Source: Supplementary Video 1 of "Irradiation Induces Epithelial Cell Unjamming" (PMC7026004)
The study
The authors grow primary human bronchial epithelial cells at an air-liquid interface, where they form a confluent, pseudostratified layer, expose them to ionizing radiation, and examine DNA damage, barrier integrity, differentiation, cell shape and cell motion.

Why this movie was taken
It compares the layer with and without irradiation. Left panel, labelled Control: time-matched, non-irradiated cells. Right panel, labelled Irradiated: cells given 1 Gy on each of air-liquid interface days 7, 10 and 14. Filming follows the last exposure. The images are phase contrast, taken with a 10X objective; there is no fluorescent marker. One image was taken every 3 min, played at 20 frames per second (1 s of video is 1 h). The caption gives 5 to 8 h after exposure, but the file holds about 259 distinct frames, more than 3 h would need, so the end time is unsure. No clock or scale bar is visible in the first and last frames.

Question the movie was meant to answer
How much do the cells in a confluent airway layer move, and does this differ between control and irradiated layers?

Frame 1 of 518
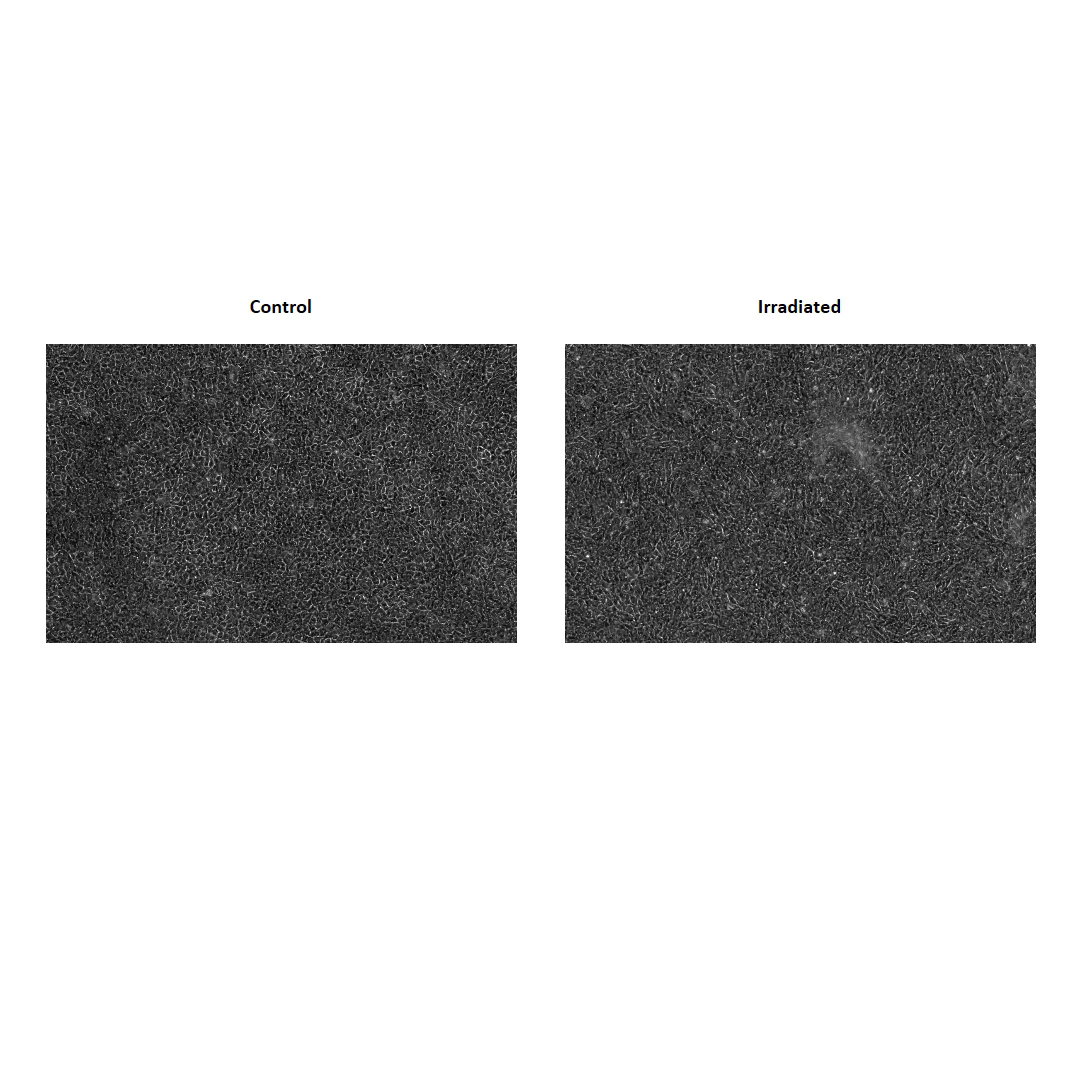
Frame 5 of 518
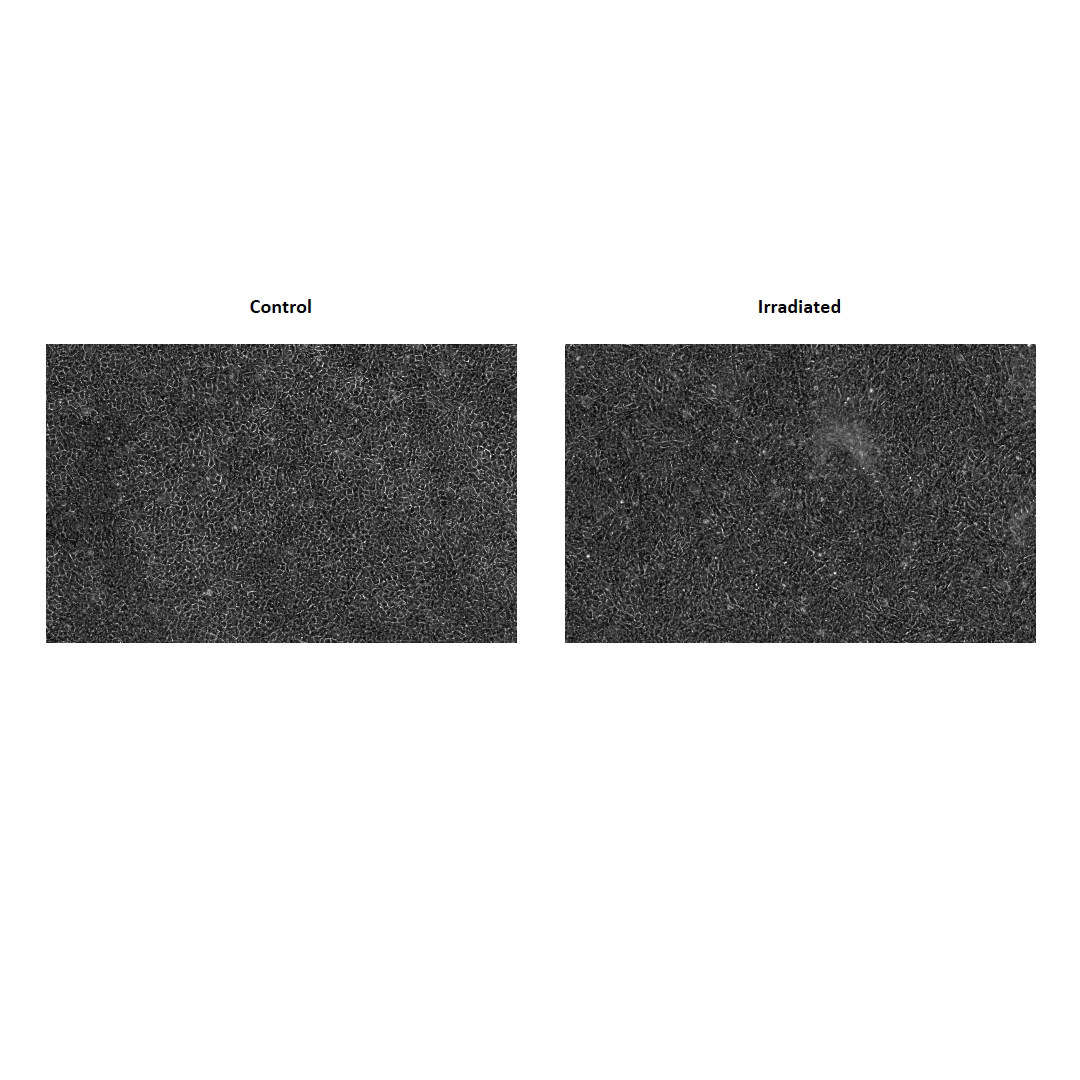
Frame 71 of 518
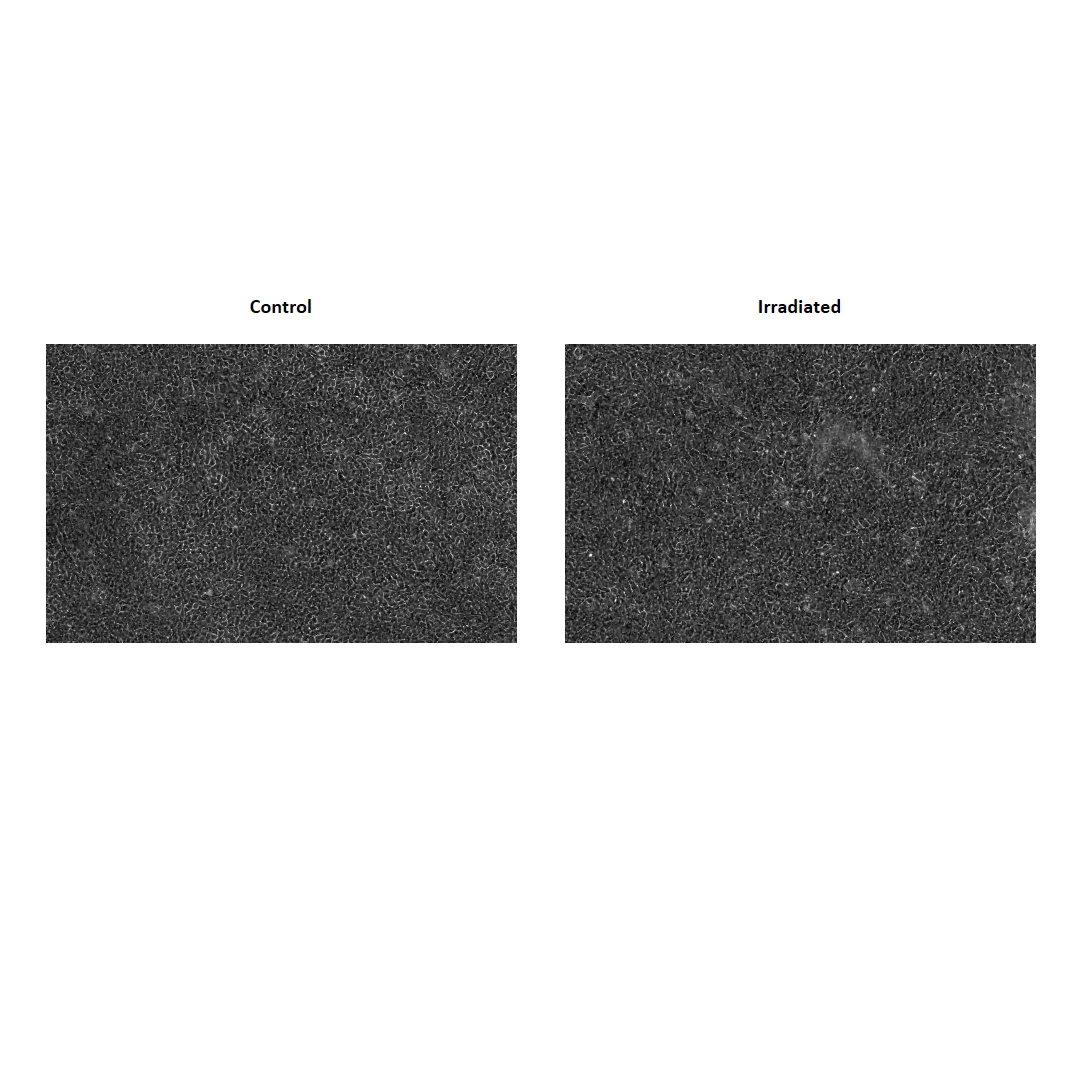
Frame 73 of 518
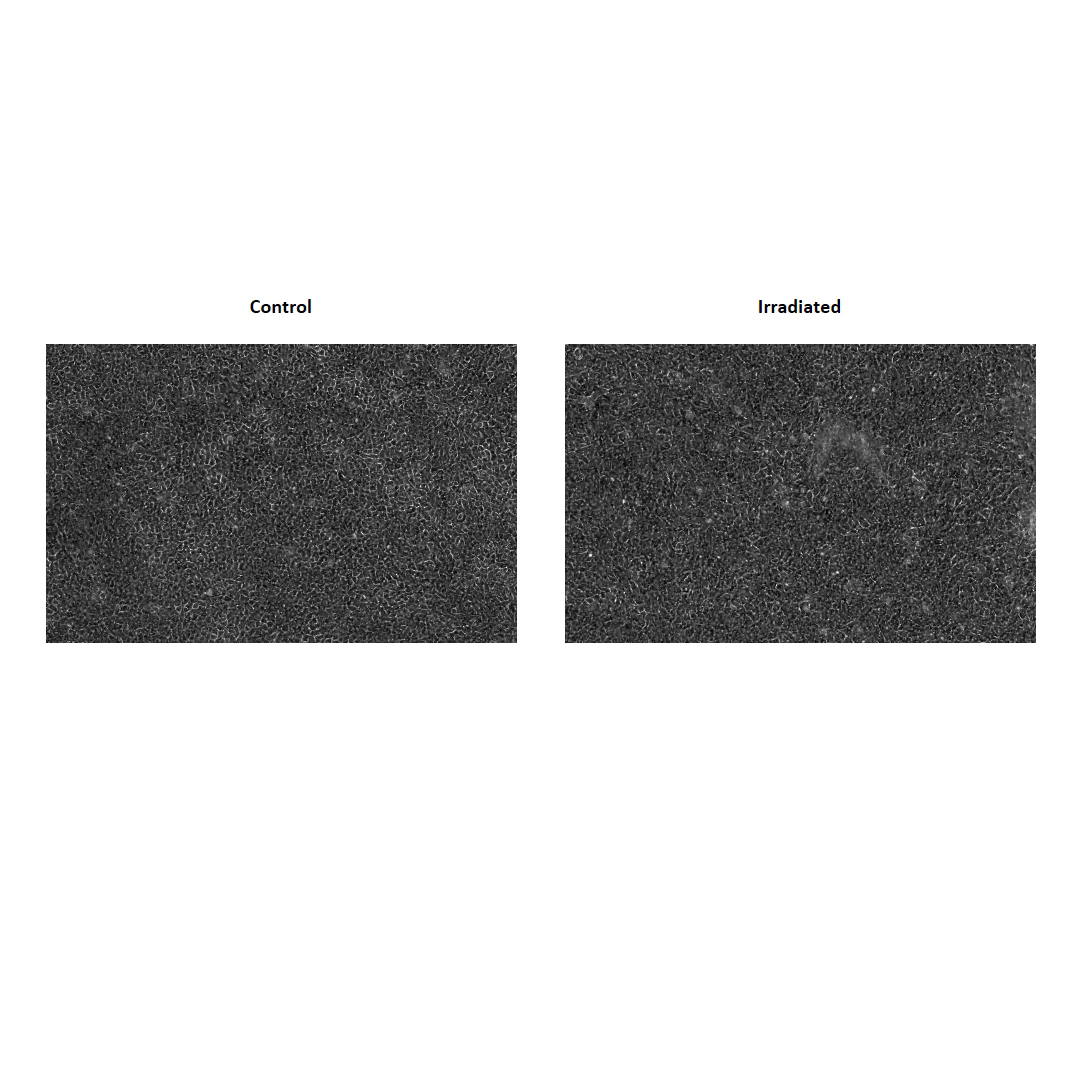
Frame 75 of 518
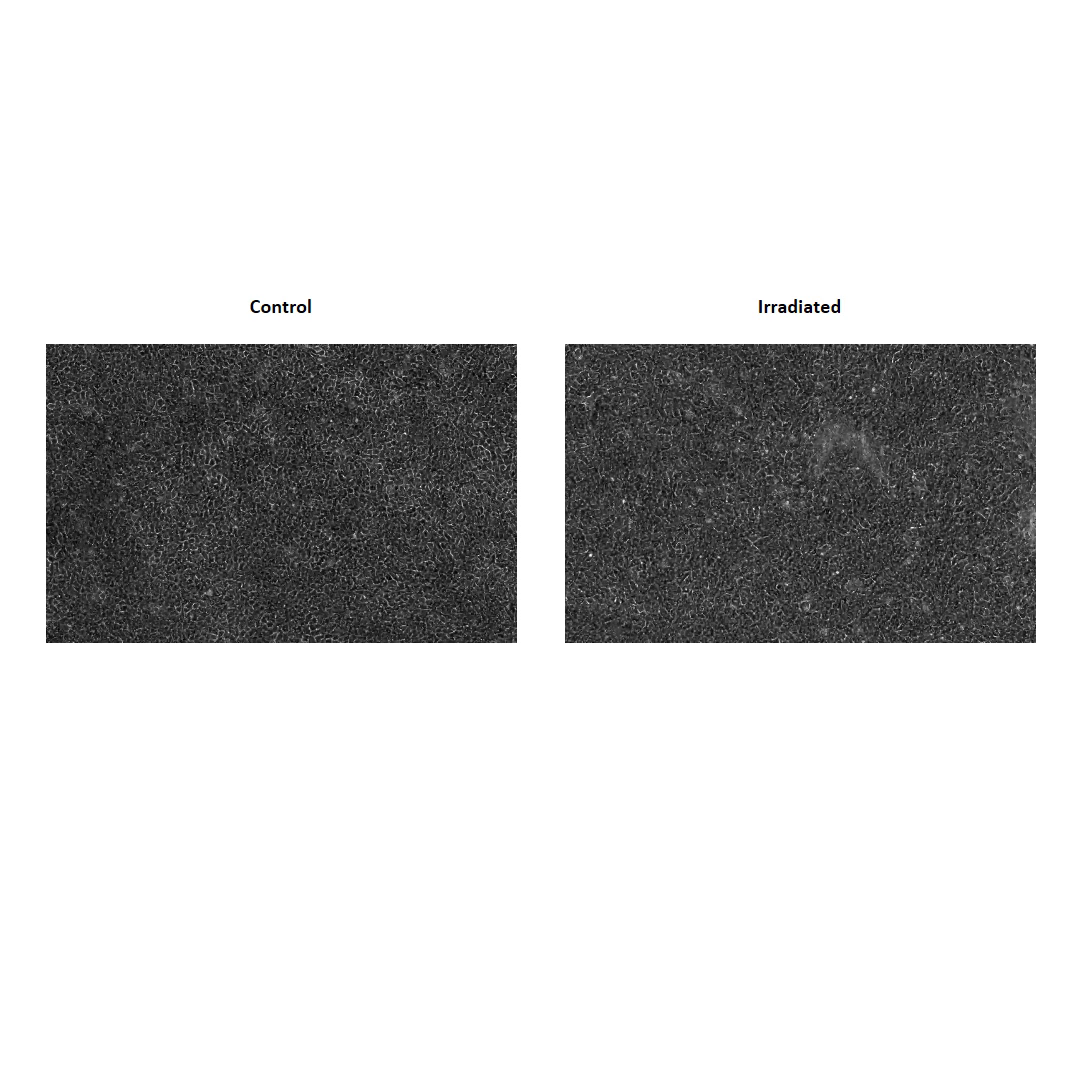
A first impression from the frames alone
Confluent irradiated cells flow in packs about ten cells wide while the control stays arrested. Seen: the notes record irradiated groups moving past fixed specks in several directions, the fastest at about one cell width per hour early on. Control cells shift by only hundredths of a width per hour, and their bright bodies and larger-cell cluster keep their spacing in every close-up. No gap opens. Established: unjammed bronchial layers can migrate in cooperative packs. Inference: repeated 1 Gy doses either unjammed a mature layer or prevented it from finishing jamming. The movie cannot separate these, because motion before irradiation was not filmed.

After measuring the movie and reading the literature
Irradiated airway cells flow; unirradiated cells stay put
In one filmed field the irradiated airway layer slides about in multicellular streams while one unirradiated field hardly moves, which is exactly the result the source paper already reports in its title, text and Figure 4.

A mature airway lining is normally locked in place. The first reader saw irradiated cells drift in groups while control cells stayed still. In the one field filmed per condition that is correct, and it is the source paper's headline result.

What could not be tested comes first: motion before irradiation, replicate fields, neighbour exchange and cell shape are not available in this movie, so it shows a difference but not its cause.

The file holds 346 distinct images, about 17 h, close to the 18 h in the Methods and longer than the caption's 5-8 h. In the first 3 h, 310 of 432 irradiated patches moved further than any control patch; by 14-17 h it was still 289. The remaining 122 stayed within the control range, so the flow is patchy. Irradiated motion persisted from one half hour to the next and control motion hardly did. Streams are about seven cells across, and the average cell moves about a seventh of its width per hour. The first reader's ten cells is generous, and one width per hour describes only the extreme tail.

Stage drift exists but does not explain the flow. Only 15 of 39 tracked bright bodies in the irradiated panel hold a common shift of about 2.5 px; the others move too. Beside 11 of those 15 the layer slid by more than 1 px, against 1 of 33 in control.

The paper cites this video for 6.21 against 0.79 um of displacement over 3 h and shows streams and six donors, one of which hardly responds. It adds elongation, an unchanged barrier, no mesenchymal shift, and a TGF-beta receptor inhibitor effect at p = 0.056. The group later reported the same with the same doses.

The first reader's caution is fair: the doses may have stopped the layer from finishing jamming, and the paper does not address this. TGF-beta can delay jamming in these cells. But 3 of 3 non-asthmatic donors were arrested before day 6, ahead of the first dose on day 7, so unjamming is favoured, as inference.

The source does not plot one feature: irradiated speed halved over the movie, in 408 of 432 patches. It is one field, may be settling after transfer, and irradiated layers are reported fast at 72 h. I do not claim it.

Verdict: real, already reported, low interest.

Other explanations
1. Radiation kept a maturing layer from finishing jamming (about 15%). For: TGF-beta priming delays jamming and asthmatic layers jam late. Against: 3 of 3 non-asthmatic donors were jammed before day 6. Untested here.
2. A field, well or handling difference, including settling after transfer to the microscope (about 8%). For: one field each, and irradiated motion decays. Against: six donors in Figure 4B, an independent later dataset, and control kept as time-matched does not show a similar early burst.
3. Stage or focus drift as the whole cause (about 2%). For: a real shared shift of about 2.5 px, and several bright bodies that do not hold still. Against: 11 of 15 fixed bodies are passed by the layer, against 1 of 33 in control.

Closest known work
Nearest: PMC7026004 (source, opened): same movie and same claim. Nothing in the main finding is left as new.
PMC10151827 (opened): same group, same 1 Gy on days 7, 10, 14; swirling motion in irradiated layers, control still. Differs: 24-72 h, basal cells.
PMC7542457 (opened): compression unjams the same kind of layer into cooperative packs. Differs: stimulus.
PMC13213797 (opened): jamming before day 6 in non-asthmatic layers; TGF-beta priming delays it. Differs: no irradiation in the passages read.
PMC12832454 (opened): irradiated basal cells then differentiated; infers motility from shape and mRNA.
PMC4666305 (Park 2015): not available.

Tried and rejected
Stage drift as the whole cause: rejected by fixed bodies, though fewer bodies are fixed (15 of 39) than my first draft implied. Copied frames: removed. Window overlap as the source of streams: smaller windows still separate the panels. Poor tracking: 11.6% of early irradiated windows were masked, none in control, and 153 of 432 irradiated patches had at least one masked step; the clean ones give the same answer (204 of 279). Median subtraction: some of what it removes is tissue flow (mean 1.3 px in x beyond the fixed bodies), so it understates irradiated motion. Small-window speeds have a control noise floor of about 0.36 px/h. Neighbour exchange and cell shape: not measured, 6-7 px per cell is too coarse.

